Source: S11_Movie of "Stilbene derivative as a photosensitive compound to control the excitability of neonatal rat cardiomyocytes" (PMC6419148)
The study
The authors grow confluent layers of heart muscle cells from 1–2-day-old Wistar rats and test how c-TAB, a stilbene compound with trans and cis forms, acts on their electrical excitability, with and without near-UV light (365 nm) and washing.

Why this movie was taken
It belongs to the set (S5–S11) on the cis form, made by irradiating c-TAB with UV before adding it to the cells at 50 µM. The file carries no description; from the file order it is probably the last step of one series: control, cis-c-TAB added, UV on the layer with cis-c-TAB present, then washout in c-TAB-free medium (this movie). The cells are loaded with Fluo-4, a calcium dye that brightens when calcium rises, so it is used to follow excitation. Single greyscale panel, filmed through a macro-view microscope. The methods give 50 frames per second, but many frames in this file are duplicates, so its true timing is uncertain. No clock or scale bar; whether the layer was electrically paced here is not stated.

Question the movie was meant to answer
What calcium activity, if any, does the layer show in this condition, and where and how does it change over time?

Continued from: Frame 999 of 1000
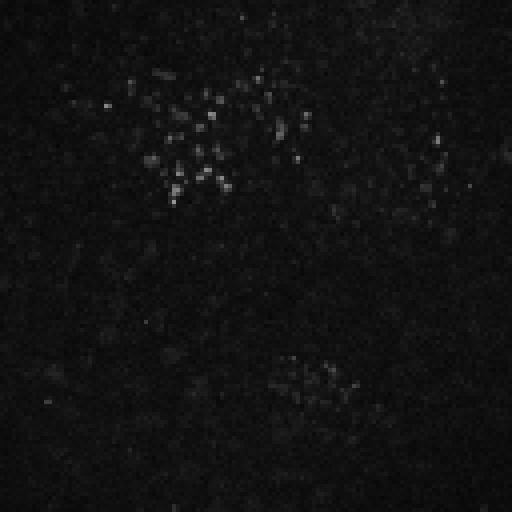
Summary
In a heart-cell layer, sodium current fires each cell, calcium entry triggers release from the sarcoplasmic reticulum, and gap-junction current excites the next cell; SERCA and the sodium–calcium exchanger then clear the calcium. Fluo-4 shows this sequence only as brightening and slower fading, so the currents are inferred. Real time is uncertain, so I give frame numbers.

At the start, broken fronts already cross parts of the sheet. A new focus becomes the main wave (frames 79–141), stalls, and leaves the layer almost silent around 197–215, with only a small mid-layer cluster firing next. A second burst is underway by 323: separate fronts join near 369, reach the middle by 415, then fade into a deeper lull around 530. A third burst starts near 540. A lower-layer wave breaks into the middle around 705, and another band re-excites tissue behind it by 829. Activity then shifts between regions, ending with a ragged upper front and weaker groups at 999. Recruitment stays patchy throughout, with delays and local failures.

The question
The movie answers this partly. It shows repeated calcium activity starting at several sites, spreading in patches and dying out regionally. Most responding cells fire more than once: 416 of 501 tracked bright spots fired at least twice, with a median of 280 frames between firings (middle half 246–328). No single wave sweeps the visible sheet, and no closed re-entrant circuit is visible, although hidden paths through dim cells cannot be excluded.

If this is the washout step, the layer is still excitable afterwards. Companion movies show the range: S5 and S7 have broad, nearly continuous fronts recurring about every 334 and 578 frames, S8 has ragged but wide fronts about every 166, and S9 and S10 show mostly isolated flicker with one broad brightening each. None of these five shows the same field as this movie, and their conditions are not labelled, so they give no before-and-after for these cells. How much washing restored, and whether cis-c-TAB, UV or the culture causes the patchiness, needs same-field recordings, the pacing state and true frame timing. For a related compound, azoTAB, the trans form suppressed sodium and calcium currents, and UV or a long washout reversed this (PMC4807758); whether c-TAB acts alike is not tested here.

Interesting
1. The same cells respond again, but the direction of travel changes. The first two passages through the upper and middle layer run downward in a similar order (79–141, 323–415); the third runs upward (681–743). The responders therefore probably form a fixed network (quite confident), set by excitability, coupling or dye loading, that can be entered from different sides. Rat monolayers rich in fibroblasts also conduct through branching myocyte networks (PMC6438583). Voltage imaging followed by connexin-43 and myocyte staining of the same field would test this.

2. A compact lower group starts activity three times from the same cells, at 341, 609 and about 876, nearly evenly spaced. This suggests a stable focus (moderately confident); local pacing or a hidden circuit could mimic it. Sites elsewhere are less regular. Knowing the pacing state, or removing that spot, would decide.

3. Cells ahead of a front sometimes fire before the gap behind them fills (121–141, 415, 681–705). Current may cross dim cells, with gap cells needing input from both sides (moderately confident). In one band, cells refired after only about 110–175 frames (829), so recovery alone may not explain the long pauses; too few starting sites may matter too. Fast voltage mapping with partial gap-junction block, and pacing at varied intervals, would help.

